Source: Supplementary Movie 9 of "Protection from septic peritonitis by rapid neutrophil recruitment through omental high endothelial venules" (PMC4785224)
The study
The authors use mouse models of acute abdominal inflammation and infection to study the greater omentum, a fatty, vascularized organ in the abdominal cavity containing immune cell clusters called milky spots. They image it in living, anaesthetised mice and test how neutrophils and bacteria behave there.

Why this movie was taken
It belongs to the bacterial infection part. Fluorescent E. coli (red) were injected into the abdominal cavity of a LysM-eGFP mouse, and a milky spot was imaged intravitally after 2 h. The methods say imaging used heat-inactivated, labelled E. coli particles. Neutrophils are bright green; in this mouse line macrophages can be dimly green. Single panel; each frame is a maximum intensity projection of a 30 µm z-stack, so depth is collapsed and overlapping colours may lie at different depths. Scale bar 10 µm. The printed clock runs from 00:00 to 00:46 over 47 frames; its units are not stated. No blocking antibody is mentioned.

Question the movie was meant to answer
How do neutrophils behave in a milky spot containing bacteria, and where are the bacteria relative to these cells over time?

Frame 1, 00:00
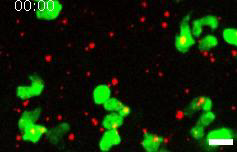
The milky spot is an immune cell cluster in the omental fat, built around dense capillaries. Known from other work, its resident macrophages and B lymphocytes sample peritoneal fluid, and during inflammation neutrophils leave its vessels and gather there. Only LysM-eGFP cells and labelled E. coli are visible here, so the dark spaces between them probably hold unlabelled lymphocytes, stroma and vessels. The bacterial particles are heat-inactivated and cannot swim or divide; any displacement must come from cells carrying them, fluid flow or tissue movement. The movie therefore tests whether neutrophils crawl, meet bacteria, and keep or carry them.

Two hours after injection, both partners are already in the tissue. Neutrophils sit singly and in loose chains, not one compact aggregate. Some are rounded, while others are bent or drawn out into a narrow process, shapes typical of crawling cells, though one frame cannot prove movement. The faintest eGFP cell, low on the left, could be a macrophage or a neutrophil partly out of depth. Many bacteria still lie free between cells, but several overlap neutrophils, including one within the broad body of the tapered cell at upper right. This suggests uptake has begun, but the projection cannot separate ingested bacteria from those attached, or lying above or below.

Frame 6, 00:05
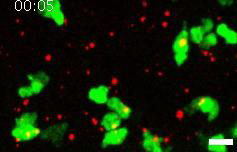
The neutrophils are actively crawling and reshaping on the spot, while most free bacteria hold their positions. Those still particles act as landmarks, arguing against bulk flow or tissue drift and pointing to actin-driven movement. The tapered body pushes out a narrow lobe opposite its thin process, the lobe swells and the process thins, so that the front gains 5–6 µm. A neck sets the lobe off from the body at first, so this may be one cell flowing forward or a second cell emerging from beneath the first. The overlapping bacterium shifts only about 1 µm, leaving uptake unproven.

The clearest sign of carriage is in the cell beside the faint one: two bacteria shift roughly 2 µm in the same direction as the cell, so they are probably ingested or firmly attached. A third particle at its edge stays put while the cell moves onto it, as do nearby free ones. At the top edge, another neutrophil extends a lobe to a free bacterium. The separate lobes at lower right become one curved cell, so they were probably its own extensions, though overlapping cells remain possible. The faint cell scarcely travels, which fits a macrophage without proving it.

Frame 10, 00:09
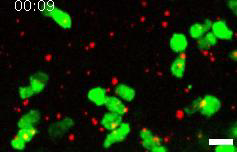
One neutrophil is now carrying bacteria through the tissue. The tapered upper-right body pinches at its waist and separates into a rounded cell that stays and a smaller one that crawls away. Mature neutrophils do not divide, so these were probably two overlapping cells, the second emerging from beneath the first. The departing cell takes two particles some 6–10 µm past motionless free bacteria: one lies within its body, the other at its rear. Shared travel makes ingestion or firm attachment far likelier than chance overlap.

At the top edge, the neutrophil's front advances over the bacterium it had reached, while that particle stays almost still, so contact has progressed but uptake is unproven. A new neutrophil appears beside the central chain between consecutive frames, with no approach across the tissue, so it came either through blood flow or from another depth. The faint cell shifts 2–3 µm and reshapes, so its earlier immobility no longer supports a macrophage identity.

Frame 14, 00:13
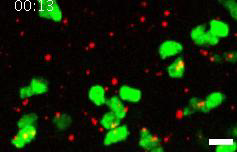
Neutrophils here hold on to some bacteria and abandon others, so contact does not guarantee capture. At the top edge, the neutrophil draws back about 4–5 µm and the bacterium it had covered reappears in the same place, now free. The cell had not engulfed it: it was either weakly touched or at another depth, so my suggestion that contact was progressing looks wrong.

The carrying neutrophil beneath the rounded one does the opposite. Its body nearly stops, while the bacterium at its rear is drawn about 3 µm inward to sit beside the first. The tail has probably retracted, or the bacterium is being pulled in by the cell's actin cortex; either supports firm attachment or ingestion. The rounded neutrophil, stationary before, now flattens and crawls about 4 µm.

The bright neutrophil beside the central chain is missing from one frame, and a cell of the same look fills the spot in the next. Crawling is too slow for that, so it is probably being replaced or displaced by flow, or leaving and re-entering the imaged depth.

At the right edge, a dim eGFP cell brings a bacterium about 2 µm inward and extends a thin process toward a stationary free one. Farther down, a bright neutrophil crawls off, leaving its overlapping bacterium with a dimmer cell or its own tail.

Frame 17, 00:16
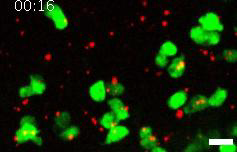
Some neutrophils here are probably carried by blood flow as well as crawling. The bright, bacterium-free cell beside the central chain again disappears between consecutive frames. One frame later a similar cell appears about 20 µm away and a dim one close to the vacated spot. Neighbours shift only a few micrometres, so these cells may be pausing in capillaries and detaching. Fast movement through the stack remains possible, and identity across the gap is unproven.

The crawling cells keep probing. The top-edge neutrophil advances about 3 µm and again overlaps the bacterium it left, which stays put. The rounded neutrophil above the carrier extends a lobe that swells, or uncovers a second cell, while the carrier keeps its two particles. The right-edge cell withdraws its process from the free bacterium without taking it. The bacteria left by the departing neutrophil belong to a separate dim cell, not a tail. Near the faint cell, another eGFP cell suddenly overlaps a stationary bacterium.

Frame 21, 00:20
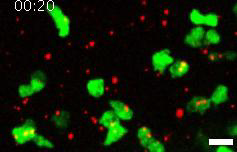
Neutrophils keep passing over bacteria without collecting them, while a few cells hold on to theirs. The abrupt arrivals leave as abruptly: the bright oval cell, the dim one above the central chain and the one beside the faint cell all vanish between two consecutive frames. Their neighbours and the free bacteria barely move, so a focus shift is unlikely. Release into capillary flow fits, though movement out of the imaged depth remains possible. The last two leave their overlapping bacteria in place, so that overlap was not uptake.

Above the carrier, the rounded body drains into its lower lobe and the pair becomes one compact cell, favouring a single neutrophil crawling behind its leading edge. It briefly covers a bacterium, which reappears unmoved. The top-edge cell likewise slides about 3 µm past its stationary particle.

The right-edge cell re-extends over the free bacterium it had abandoned, and its own particle moves steadily about 4 µm in that direction. That suggests transport inside or on the cell as its contents flow forward.

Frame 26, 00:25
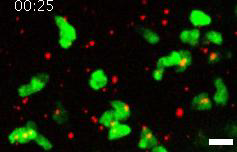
The right-edge cell brings its carried bacterium onto the one that had lain free. It draws that particle about 3 µm farther inward until the two form one spot, and eGFP signal builds around them while fading where the cell's other end had been, so the cell body has probably flowed to this place. The free particle itself has not moved, so the cell has reached it but has not been shown to take it.

Beside the carrier, the bright neutrophil first pushes a lobe over a still bacterium, then sends a second toward the carrier. Its body flows into that one until the two cells overlap, leaving a thin-necked tail over the bacterium: competing protrusions, with one winning for now. The carrier keeps its two particles, now drawn together. The top-edge cell advances 4–5 µm, and its old bacterium emerges unmoved at its rear.

Several neutrophils appear for only a frame or two, near the lower-left cluster and then mid-tissue. Two overlap bacteria that stay put. Such brief visits favour capillary transit over crawling through the stack.

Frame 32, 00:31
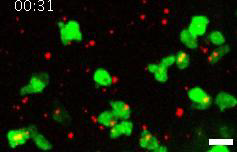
Neutrophils that hold bacteria reposition them, while others change direction without collecting any. In the lower-left cluster, one particle travels about 2.5 µm along the cells onto another near their far end, and a third trails behind by about 2 µm, as the cells shorten. The particle they close on has barely moved since the cells covered it, so the others are being brought to it. That favours ingested cargo moved by contraction or cytoskeletal transport, with firm surface attachment still possible.

The neutrophil beside the carrier reverses: its body flows back into the supposed tail, then a new lobe reaches toward a free bacterium. The protrusion I called the winner therefore did not hold. The carrier keeps its pair. The top-edge cell thins its rear and retracts it, leaving its old bacterium behind.

The right-edge cell moves its particle past the free one: the single spot splits, one bacterium staying at the free particle's place and the other lying about 3 µm beyond it. Most of the cell's eGFP signal withdraws the opposite way, then extends over both again. Only one of the pair is being moved, probably by a thin part of the cell that stays with it. Farther left, a bright neutrophil crawls about 3 µm onto a dimmer neighbour, where no bacterium is evident. Another appears abruptly over the lower-right bacterium-bearing cell, so that new overlap is not evidence of uptake.

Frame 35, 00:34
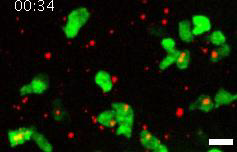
The right-edge cell draws its bacterium back onto the free one. The particle that lay about 3 µm beyond returns, and the two form one spot with eGFP signal around them. The free bacterium keeps its place relative to its neighbours, so the cell is shuttling one particle back and forth across a stationary one, not collecting both. A reversal that nearby free particles do not share needs a cell's pull, which supports firm attachment or ingestion of that single particle.

Other neutrophils move without collecting. The one beside the carrier withdraws the lobe that had reached toward a free bacterium, stretches against the carrier, then pushes out a new lobe that swells into a round head as its rear narrows. The bacterium stays behind, and the carrier keeps its pair. The top-left neutrophil elongates and advances about 5 µm past unmoved particles, while the central one extends a lobe onto a small bacterium.

The bright cell over the lower-right bacterium-bearer vanishes, leaving the bacterium in its dim host, and a dimmer cell shows for one frame about 10 µm away. Another bright neutrophil appears at the bottom edge for one frame, again fitting capillary transit.

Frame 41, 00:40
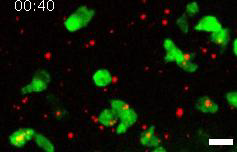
The right-edge cell leaves with one bacterium and without the other. The particle it had shuttled separates from the pair and travels about 6 µm with the dim cell until it overlaps the neighbouring neutrophil, while the other stays exposed where it has lain from the start. Only the travelling one was held. Hand-over to the neighbour is possible, but the two cells may simply overlap.

The bright neutrophil beside the carrier rounds up, then sends out a thin process, and its body flows along it until it overlaps the carrier. The carrier meanwhile stretches away, and its two bacteria separate to about 3 µm, one near its fading rear, so keeping both is less certain. This could be contact-driven repulsion or coincidence.

The central neutrophil withdraws its lobe and rounds up, exposing its small bacterium unmoved. Elsewhere, the lower-left cluster keeps its bacteria grouped. Bright cells again appear for single frames, consistent with capillary transit.

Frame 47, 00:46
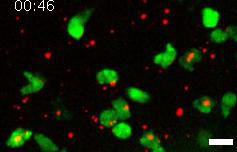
The carrier keeps its bacteria as its neighbour pulls away. The bright neutrophil overlapping it withdraws 4–5 µm with no cargo, while the dimmer carrier's two bacteria come back together; my doubt that it kept both now looks wrong. At the right, the other held particle shifts 3–4 µm outward with dim eGFP signal, and the neutrophil it had overlapped stays in place without it, arguing against hand-over.

In the central cluster, the curved body resolves into two cells: the brighter one pours into its lower lobe and rounds up, leaving a bacterium over its dimmer partner. That particle has not moved since the movie began, so overlap alone does not show that the partner holds it. The central neutrophil pushes onto the bacterium beside it, which then slides about 2 µm along the cell edge, suggesting attachment rather than proven uptake.

Two elongated cells appear abruptly five clock counts apart in nearly the same place, the second in the last frame. Together with earlier brief visitors, most of which lie along one curved track through the field, this supports a shared capillary path, though no vessel label confirms it.

The movie ends with many free bacteria still in place and no single large aggregate. Cargo is often in dim cells, which could be macrophages or dimmer neutrophils, but eGFP has faded across the whole field, so late dimness says little by itself.

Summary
A milky spot brings crawling neutrophils and peritoneal bacteria together in the omentum, and the cells sort the bacteria particle by particle. From 00:00, eGFP-bright neutrophils lie among scattered bacteria that are mostly free, some overlapping cells. The neutrophils extend lobes, flow into them and retract their rears. The field drifts as a whole by only about 1 µm, and once that is allowed for most free particles stay within about 0.5 µm of their starting places, so neither tissue drift nor bulk flow explains this motion.

By 00:09 one cell carries two bacteria 6–10 µm past stationary ones. It draws them together by 00:13 and still holds them, nearly adjacent, at 00:46. Bacteria in the lower-left cluster and in the dim lower-right cell also move into compact groups by 00:34. Other contacts fail: the top-edge neutrophil covers a bacterium, uncovers it at 00:13, covers it again and has passed it by 00:25. The right-edge cell shuttles one particle onto, past and back across a free one between 00:20 and 00:34, then leaves with only its own. Neutrophils also appear or vanish between frames, and about two-thirds of the single-frame visitors lie along one curved track, so they are probably in a capillary. No single large aggregate forms, and many bacteria remain free at 00:46.

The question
The movie answers this partly. Neutrophils crawl, probe and reshape among the bacteria, often touching neighbours without forming a large swarm. Large neutrophil aggregates on omental clusters have been described at 6–24 h of zymosan peritonitis (PMC7156918), so 2 h may simply be early. Bacteria fall into two groups: particles that stay in place, whether or not a cell lies over them, and particles that move with individual cells. The carrier, compared across 00:09, 00:13, 00:20, 00:34 and 00:46, is the best evidence for stable association, probably phagocytosis. The top-edge and right-edge cells show that overlap alone is not capture. The projection cannot separate ingestion from attachment, and some bacteria-bearing cells may be macrophages. Killing cannot be judged with inactivated particles. The clock units are unstated: seconds would make the carrier move at about 100 µm per minute, implausibly fast for crawling, so counts are probably minutes, giving about 2 µm per minute.

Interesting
Retained bacteria are often in dimmer cells while brighter neighbours leave empty. Macrophages may hold much of the cargo, as they are the dim eGFP cells expected here. The carrier dims by about half between 00:13 and 00:46, but its bacteria-free neighbours lose roughly a third over the same time, so much of this is probably bleaching or a field-wide focus change; only the excess could reflect depth, cell spreading or a change after uptake. Confidence is low. Ly6G and F4/80 labelling with full z-stacks would test this.

Carried bacteria converge within cells, in the lower-left cluster from 00:25 to 00:31 and in the lower-right cell from 00:20 to 00:34. In the lower-left cluster they close on a particle that barely moves. This could reflect phagosome transport or cell shortening. Confidence is moderate for convergence, low for mechanism. A pH-sensitive bacterial dye, a membrane label and microtubule inhibition would help.

Neutrophils repeatedly cross free bacteria without displacing them. The particles may be poorly opsonised, at another depth, or already held by matrix, unlabelled cells or extracellular DNA; neutrophil-derived DNA-coated aggregates help the inflamed omentum capture E. coli in other work (PMC7156918). Confidence is high that they stay put, low about why. Opsonised versus unopsonised particles could be compared, with macrophages, matrix and extracellular DNA labelled.

